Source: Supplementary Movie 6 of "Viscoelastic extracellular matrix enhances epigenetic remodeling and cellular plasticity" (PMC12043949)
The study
The authors grow primary ear fibroblasts from adult mice on RGD-coupled alginate gels whose stiffness (2, 10 or 20 kPa) and stress relaxation (elastic, slow-relaxing or fast-relaxing) are set separately, and ask whether the viscoelasticity of the substrate affects the cell nucleus, chromatin and cell reprogramming.

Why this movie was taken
It is one of six movies (two each on 2 kPa elastic, slow-relaxing and fast-relaxing gels) following the nuclear lamina in living cells. This is the second slow-relaxing example: a 2 kPa ionically crosslinked gel with a stress relaxation half time of about 1000 s. The fibroblasts express GFP-tagged wild-type lamin A from a retroviral vector; green shows lamin A, a component of the nuclear lamina. Single panel, time-lapse fluorescence microscopy. The printed clock runs from 0 to 30 min over 7 frames (about 5 min apart if evenly spaced). Scale bar 5 µm. The paper does not say whether frames are single planes or projections, or how long after seeding filming began.

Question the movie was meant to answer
How do the shape and structure of the nuclear lamina behave over time in fibroblasts on this substrate?

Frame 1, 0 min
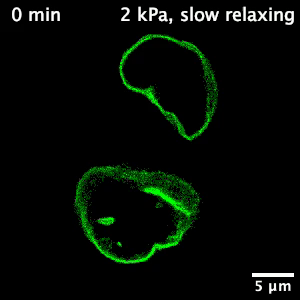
Lamin A assembles into a filament meshwork under the inner nuclear membrane, giving the nucleus much of its stiffness and anchoring chromatin at the periphery. LINC complexes connect this shell to actin, microtubules and intermediate filaments, so forces from adhesions on the RGD-alginate can reach it. In other cells, fibroblasts included, rounded nuclei carry a wrinkled lamina whose folds smooth out as the cell spreads and flattens the nucleus [PMC12910434]; a soft gel that limits spreading would probably leave that slack in place. This gel loses half its stress in about 1000 s, roughly 17 min, so it can yield within the 30 min filmed; the movie tests whether lamina shape holds or shifts over that time.

Both nuclei, about 14 and 15 µm long, start out with continuous but buckled laminas. The upper nucleus is kidney-shaped and pleated along its indented side, where perinuclear cytoskeleton or the centrosome may press, though neither is labelled. Its convex flank is unwrinkled but already spreads into a faint band over 1 µm wide, so the envelope there probably slopes through the optical section. The lower nucleus has a notch and an intense lamin A ridge running inward from its edge, probably a fold that stacks two lamina layers. Its isolated interior patches are probably invaginations cut in cross-section, although intranuclear lamin A aggregates from overexpression could look similar. Its own broad, faint margin also suggests a sloping envelope. The dark interiors suggest most GFP-lamin A is in the lamina, though display contrast could hide a dilute nucleoplasmic pool.

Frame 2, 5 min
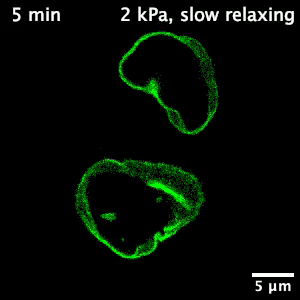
Both laminas flex locally within 5 min while keeping their main folds, as expected of a slack but cohesive shell with more surface than its volume needs. In the upper nucleus, the indented side sharpens at one pleat into a bright inward knot, while the neighbouring pleat opens into two lamin-lined edges; the pointed lower end rounds off. In the lower nucleus, the notch tightens into a small hook flanked by a new faint pocket, and a shallow crease appears on the opposite margin.

Lamin A exchanges slowly in other interphase cells, so the bright spots probably reflect stacked or tilted lamina rather than new assembly. Fluctuating cytoskeletal pushing or pulling could drive this, but some margins of both nuclei also broaden, so a small focal shift may contribute. The long ridge and interior patches persist, which rules out fleeting ruffles but does not separate invaginations from aggregates. Without a gel comparison, none of this can be assigned to stress relaxation.

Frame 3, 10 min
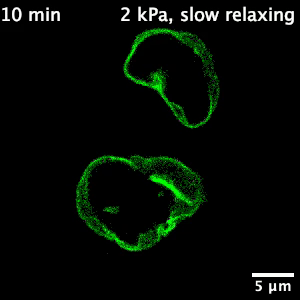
Both laminas keep buckling along established folds, so the slack envelope seems to rearrange its surplus surface at existing creases rather than smooth out. In the lower nucleus, the notch crumples from a hook into a small lamin-lined loop. The crease on the opposite margin persists and now sets off a small bulge, making it a developing fold rather than a passing flicker. In the upper nucleus, the inward knot spreads into a broader, branched fold while the neighbouring pocket narrows, and the blunt lobe flattens slightly.

Uneven cytoskeletal loading could bend these weak points, perhaps with chromatin resisting from inside. The long ridge barely changes shape, so it is probably a more stable fold. The smallest interior patch disappears and the largest dims, perhaps leaving the focal plane; this still does not separate invaginations from aggregates. Both nuclei shift roughly 0.5 µm the same way, more consistent with sample drift than independent nuclear movement.

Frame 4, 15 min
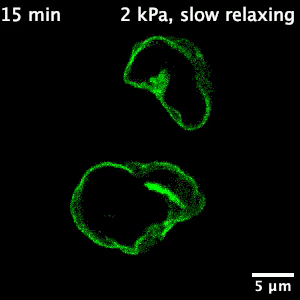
Both laminas now deform more strongly, and still mainly at folds they already had. In the lower nucleus the margin on the notch side caves in, its hollow deepening from about 0.4 to 0.6 µm, while the larger lobe rounds out; the upper crease persists but gets no deeper at the outline. The crumpled notch loop opens into a short straight flap, so that loop was a passing state of a lasting weak point. The long ridge persists, its outer end tapering, which supports a stable fold.

In the upper nucleus, the inward fold grows into a broad wedge of lamin A, the adjacent corner sharpens, and the section narrows by nearly 1 µm and loses about a tenth of its area, while the lower nucleus's area holds. Surplus envelope may be gathering into the indentation under local cytoskeletal force. A focal shift could also contribute: the large interior patch nearly vanishes, part of the lower nucleus's sloping sheet clears, and a nucleus cut near its cap would shrink in section first.

Filming is nearing the gel's 17 min half time, but that has no special meaning here, because relaxation starts when cells load the gel, not when filming begins.

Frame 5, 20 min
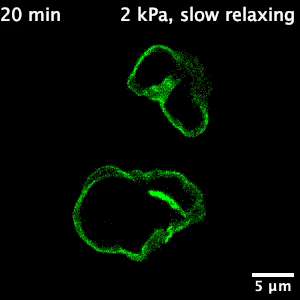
The upper nucleus now deforms most: its indentation extends across the nucleus and sets off two lobes, while its section loses another tenth or so of its area. The lamin A wedge reaches toward the convex side, whose lamina becomes more diffuse and lies nearer the wedge, and the small pleat along the lower lobe is lost into a smoother margin. A groove may be deepening where cytoskeletal force presses a slack envelope, but a sloping roof or floor entering the optical section would look similar and would also explain the shrinking section. Nothing here shows division of the nucleus: only a faint veil of lamin A, far weaker than the wedge, crosses between the wedge tip and the convex side, so no lamina wall separates the lobes.

The lower nucleus becomes waisted without losing area. Its upper crease deepens from about 0.4 to 0.7 µm, opposite the hollow on the notch side, which holds its depth. Its upper lamina separates into two contours on the larger lobe as the opposite margin thins and straightens, suggesting that the envelope tilts or rolls slightly; the notch flap kinks. The ridge keeps its place and direction, but its brightest stretch shortens from about 5.5 to 4.5 µm as the outer end thins to a faint tail, so the fold lasts while less of it is sharply in section. Both nuclei shift together by about 1 µm or less, probably through drift.

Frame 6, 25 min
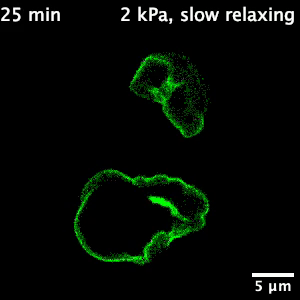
The upper nucleus now probably tilts, flattens or shifts in height, so the section grazes its roof or floor. Its convex lamina dissolves into a diffuse veil of lamin A spread over the interior, its outline shortens by about 1 µm while the pointed lower tip barely moves, and its section drops by about a fifth in area while the lower nucleus's does not shrink. The wedge thins into branching creases, and a lamin A edge now bounds the inner side of the angular upper lobe. This weakens the 20 min reading of a groove deepening across the nucleus; a creased, sloping envelope fits better. A small focal shift could affect this nucleus most if it is cut near its cap. The veil need not mean lamina loss.

The lower nucleus stays crisply sectioned and exchanges wrinkles. Its upper crease deepens slightly further, to about 0.8 µm, keeping the waist. Its larger lobe fills out as the caved-in lower margin flattens, while small scallops form along the upper margin and a nick appears at the narrow end. The notch flap shortens into the margin. The ridge bends slightly but persists. Probably the slack envelope is redistributing under uneven cytoskeletal load or internal pressure.

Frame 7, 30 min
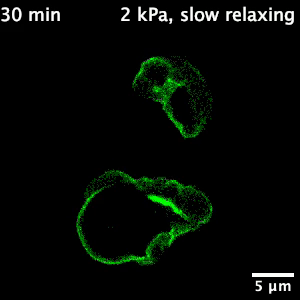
The lower nucleus's envelope now probably slopes more through the optical section. The larger lobe's upper shoulder splits into a faint outer contour and a sharper inner one, and a thin lamin A veil spreads into the narrow lobe. The upper nucleus keeps its diffuse convex side, but the veil partly clears from its lower lobe, where a dark pocket of nucleoplasm reopens beside the wedge; its section shrinks little, and its lower tip and angular corner soften. Because the lower nucleus, crisp at 25 min, now also grows diffuse, a shared focal shift becomes more likely, although the partial clearing above means the two envelopes are not simply blurring together; bleaching may add to the dimming.

Some bending still looks real. The lower nucleus's bottom margin dips inward again beside the notch, the hollow on the notch side deepens, the flap re-extends, and the narrow-end nick smooths out, so that nick was transient. The ridge straightens but endures, and the upper nucleus's wedge remains.

Over 30 min, then, these laminas neither smooth out nor visibly rupture: small wrinkles change within minutes while major folds last. That fits a slack, cohesive shell, but cannot by itself show that gel relaxation is the cause.

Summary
Lamin A forms a shell beneath the inner nuclear membrane that resists forces arriving through LINC complexes. On this soft gel, both nuclei begin at 0 min with continuous but creased laminas, as expected where an envelope has more surface than its volume needs. From 5 to 15 min, bending concentrates at existing folds: the lower nucleus's notch becomes a hook, a loop and then a flap, while the upper nucleus's indentation gathers a wedge of lamin A. The lower nucleus becomes waisted as the margin on its notch side caves in at 15 min and its upper crease deepens at 20–25 min, from about 0.4 to 0.8 µm; its section area stays within a few percent and its long internal ridge remains. The upper nucleus's section instead shrinks from 10 min on, from about 100 to 55 µm² and from about 14 to 11 µm long, and its convex lamina spreads into a diffuse veil, probably because the section grazes a sloping envelope. Neither nucleus visibly ruptures or smooths out. Uneven cytoskeletal load probably drives the bending, but no cytoskeleton is labelled, and tilt or focal drift contributes to some changes.

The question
The movie answers the question partly. On this slow-relaxing gel, these laminas stay wrinkled and change shape over 30 min, with small creases changing between frames while major folds last. The best evidence is the lower nucleus, still crisp at 25 min: its outline becomes waisted, its notch changes at 5, 10 and 15 min, and its ridge is present in every frame. Even there, interior patches and part of a sloping sheet fade by 15 min, so some of the waisting could be a change in section height. The upper nucleus is convincing only until about 10 min; after that its section shrinks steadily, and real folding cannot be separated from tilt or focus. In one companion movie of each kind, the other slow-relaxing nucleus also refolds strongly, an elastic-gel nucleus exchanges small folds within a smoother oval outline, and a fast-relaxing nucleus changes little. With so few cells and no height information, these movies cannot show that stress relaxation causes the behaviour.

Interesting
The long lamin A ridge in the lower nucleus outlasts nearby wrinkles, although its brightest stretch shortens by about a quarter by 20 min and partly recovers by 30 min. It may be a deep, stabilised fold, perhaps held by cytoskeleton or chromatin. I am moderately confident that it is a fold, less so about the stabiliser. Z-stacks with lamin B1, nuclear pore, actin and microtubule labels would test this.

The lower nucleus's notch flap shortens at 25 min and re-extends at 30 min at about the same place. This could mark a mechanically weak site or local pulling; my confidence is low to moderate. Imaging every few seconds in 3D, with actomyosin or microtubule inhibitors or LINC disruption, could distinguish these.

The two nuclei lie only about 4–5 µm apart, and the upper one's indented side partly faces the other. They might share one binucleate cell, with a centrosome or cytoskeletal structure between them, or belong to neighbours. This is a guess, because no cell boundary is visible. Membrane and centrosome labels would settle it.

